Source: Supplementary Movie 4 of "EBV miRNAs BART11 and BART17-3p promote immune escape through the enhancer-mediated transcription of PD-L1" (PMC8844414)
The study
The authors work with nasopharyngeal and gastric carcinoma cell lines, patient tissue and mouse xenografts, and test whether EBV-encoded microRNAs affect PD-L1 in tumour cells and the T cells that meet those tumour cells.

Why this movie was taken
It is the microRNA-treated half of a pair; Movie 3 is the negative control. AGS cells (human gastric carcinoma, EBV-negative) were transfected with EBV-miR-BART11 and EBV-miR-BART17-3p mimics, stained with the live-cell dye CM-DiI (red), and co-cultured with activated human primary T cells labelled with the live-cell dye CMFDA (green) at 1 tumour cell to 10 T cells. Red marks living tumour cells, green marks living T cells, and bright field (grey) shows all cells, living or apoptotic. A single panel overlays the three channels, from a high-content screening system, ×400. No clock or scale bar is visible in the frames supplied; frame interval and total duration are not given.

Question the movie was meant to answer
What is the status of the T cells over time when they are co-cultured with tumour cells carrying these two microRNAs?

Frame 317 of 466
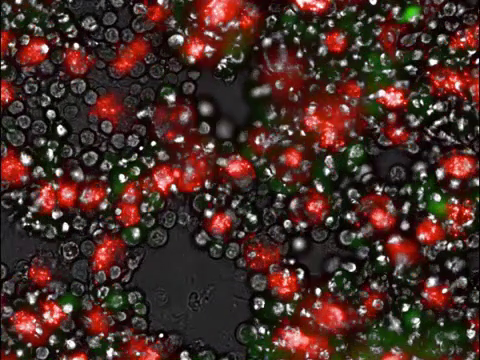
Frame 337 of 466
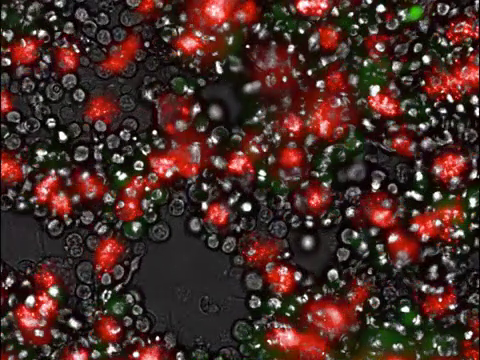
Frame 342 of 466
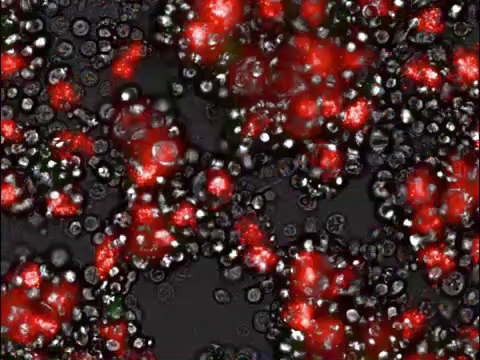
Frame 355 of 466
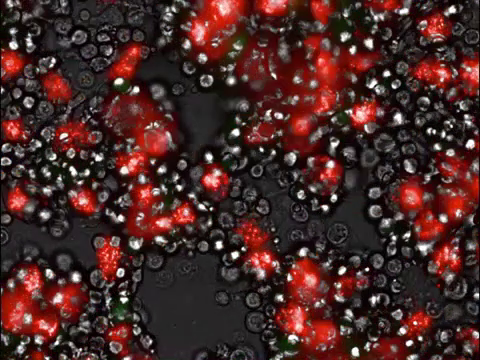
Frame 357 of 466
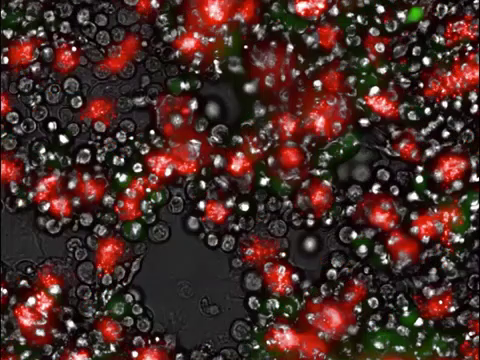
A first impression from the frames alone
The last CMFDA-positive cells sit mostly on tumour cells, and the tumour-sparse area is the poorest in dye. Seen: by the late movie nearly every cell in the close-up with residual CMFDA touches a CM-DiI-positive cell, while the many round cells in the sparse upper-left area have almost none. That area was already weakly labelled at frame 1. A dye-retaining cell appears at the top of the dim dome from about 317 to 452, although it was not verified as one cell throughout. Established: if contact with a PD-L1-bearing target were the main local cause of T-cell death, contacting cells would be expected to fail early. Inference: the pattern instead suggests that contact supports retention, that loose cells were a poorly loaded or already unhealthy fraction, or that killing acts through soluble factors or after earlier contact. It bears directly on a contact-dependent checkpoint reading. Exceptions are the saturated cells near the field edges, and thicker clusters may collect more out-of-focus light.

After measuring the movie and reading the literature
Last dye-bearing T cells lie near tumour cells
T cells still holding green dye late in this film lie somewhat nearer to tumour cells than chance, but cells at the tumour surface do not keep dye better than cells one cell-width away, and in one clearer film dye loss did not depend on distance, so protection by contact is not shown.

The claim is that the last dye-bearing T cells sit on tumour cells, awkward for a model in which touching a PD-L1-bearing cell kills the T cell.

What could not be tested comes first. The movies have no death marker, no T cells alone under the same light and no focus stack. Dye loss therefore cannot be equated with death.

What is seen. With red bleed-through removed and tumour interiors excluded, dye-bearing T cells begin at chance distance (58% of 184 within 14 pixels, null 58%) and later exceed it: 69-81% against 57-61%, significant in 5 of 8 late frames, and in 6 of 6 under a null that keeps clustering. But only 33-58% lie within 8 pixels, so 'nearly every cell touches' is too strong. The sparse upper-left was dye-poor at the start (16 against 38 units) and says little about contact.

Frames 342-356 are late images inserted early, matching frames 439-454, so no cell can be followed continuously through them. The dome cell appears in nearly all sampled frames without proof of identity.

Does being near slow dye loss? In 486 cell-windows of Movie 4, cells within 16 pixels keep more dye than farther cells (log difference 0.17, p 0.025), mostly early; the AGS control shows 0.05 (p 0.065). Without bleed correction the difference is larger, 0.28, so its size is uncertain. Touching cells (163) do no better than the next ring (203), and nominally worse in 5 of 5 windows with correction, 3 of 5 without; pooled p 0.17. Migration is a poor full explanation: the near share of tracked cells barely changes, and survivors already began nearer in 5 of 5 windows, against 2 of 5 in the control.

In the HONE1 microRNA movie, 112 tracked cells show no relation of dye loss to distance (rho -0.10, p 0.32), nor do 42 in its control. Only 3 of the 112 stayed within 15 pixels of tumour, so contact killing is not directly tested.

Judgement. A weak neighbourhood bias is real in this one field, with a fainter counterpart in its control. Touch-specific protection is not supported; touch-specific killing is neither shown nor excluded. Crowding, height and loading are the likeliest causes, by inference; my crude adjustments for them did not remove the early gradient. Field-wide fading in Movie 2 fits soluble factors, leakage or bleaching. Antibody rescue argues against a purely optical cause but uses the same whole-field dye.

The paper plots only whole-field or counted survival. The nearest method, contact-aware tracking in PMC8100528, measures motility. A stable nuclear label, a death reporter and T cells alone would decide it.

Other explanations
1. Tumour contact itself supports retention or survival (about 10%). For: near cells within 16 px fade less in Movie 4; survivors began nearer in 5 of 5 windows. Against: touching cells are no better than the next ring, nominally worse, in both AGS movies; no distance effect in Movie 2 (112 cells, half-loss rho -0.10, p 0.32) or Movie 1 (42 cells, rho -0.09, p 0.56).
2. Loose cells poorly loaded or unhealthy from the start: supported for the upper-left (16 vs 38), about 80% for that area. Insufficient for the field: the early rank correlation persists without it (-0.24).
3. Contact with a PD-L1-bearing cell kills locally. Not supported, not excluded. Nominally in its favour: touching cells retained less than the ring in 5 of 5 Movie 4 windows and 4 of 6 Movie 3 windows with bleed correction (largest: 0.17 vs 0.37, n=14 and 22), but 3 of 5 and 3 of 6 without correction, and the pooled differences are not significant. In Movie 1, 7 cells nearest tumour had an earlier half-loss (frame 295) than those at 15-60 px (624-751), but cells beyond 60 px were earliest (238). T cells move, contact before frame 1 is unseen, and Movie 2 had only 3 cells with median distance under 15 px.
4. Field-wide cause (bleaching, leakage, soluble factor). Fits Movie 2, where 54 cells beyond 60 px retain 0.07 and nearer groups beyond 15 px 0.06-0.08. Equal bleaching alone does not explain faster loss in the microRNA arms or anti-PD-L1 rescue.
5. Bleed-through: much of the raw late signal, not all.
6. Thick piles gathering out-of-focus light: plausible; crude adjustment only.

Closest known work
PMC8844414 (source, opened): nearest result. Same cultures, whole-field dye loss faster with the microRNAs. New here: the spatial measurement only.
PMC8100528 (opened by passages): nearest method. Tracks human activated CD8 T cells on astrocytes and neurons for 2 h and compares cells by contact; it measures motility, not dye loss or PD-L1.
PMC7998736 (opened by passages): EBV LMP1 induces soluble PD-L1, and cites soluble PD-L1 causing T-cell apoptosis; makes a contact-free route conceivable, but a different viral product and no spatial test.
PMC6593614 (opened by passages): CMFDA altered metabolic activity and morphology of mesenchymal stem cells; a dye caution in another cell type.
PMC3691166 (opened by passages): cytotoxicity counted by tracker dye plus propidium iodide, a death marker this movie lacks.
No paper relating CMFDA loss to T-cell distance from tumour cells was found in 7 searches. What is left as new is a weak spatial bias of unknown cause in one movie with a weaker counterpart in its control.

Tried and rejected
Raw late green peaks: rejected, 80% at frame 461 in red cells. A boosting bleed model failed to import, replaced by a lookup. Fixed-position distance bins abandoned because cells move. Optical flow held the red pattern only over about 20 steps (correlation 0.84, 0.41 after 85), so short windows were used. My first reading, that touching cells never fade first and that movement explains the bias, was narrowed: touching cells are nominally worse and net movement is too small. Movie 3 patch slopes were weak but excluded zero in 3 of 4 adjusted windows (-0.10, -0.06, -0.09; the other -0.06 did not). Its late peak excess is 5 of 5 frames by torus null but only 2 of 10 frames by the cell-area null. In Movie 1 only crowding was borderline (rho 0.30, p 0.05); in Movie 2 brighter cells kept less by mid-movie (rho -0.28, p 0.003). Movie 2 per-cell traces step near multiples of 250 frames, consistent with codec refresh, so half-times are coarse. The three misplaced images were removed from all Movie 4 rate and peak analyses except the first bins (a check also excluded them).

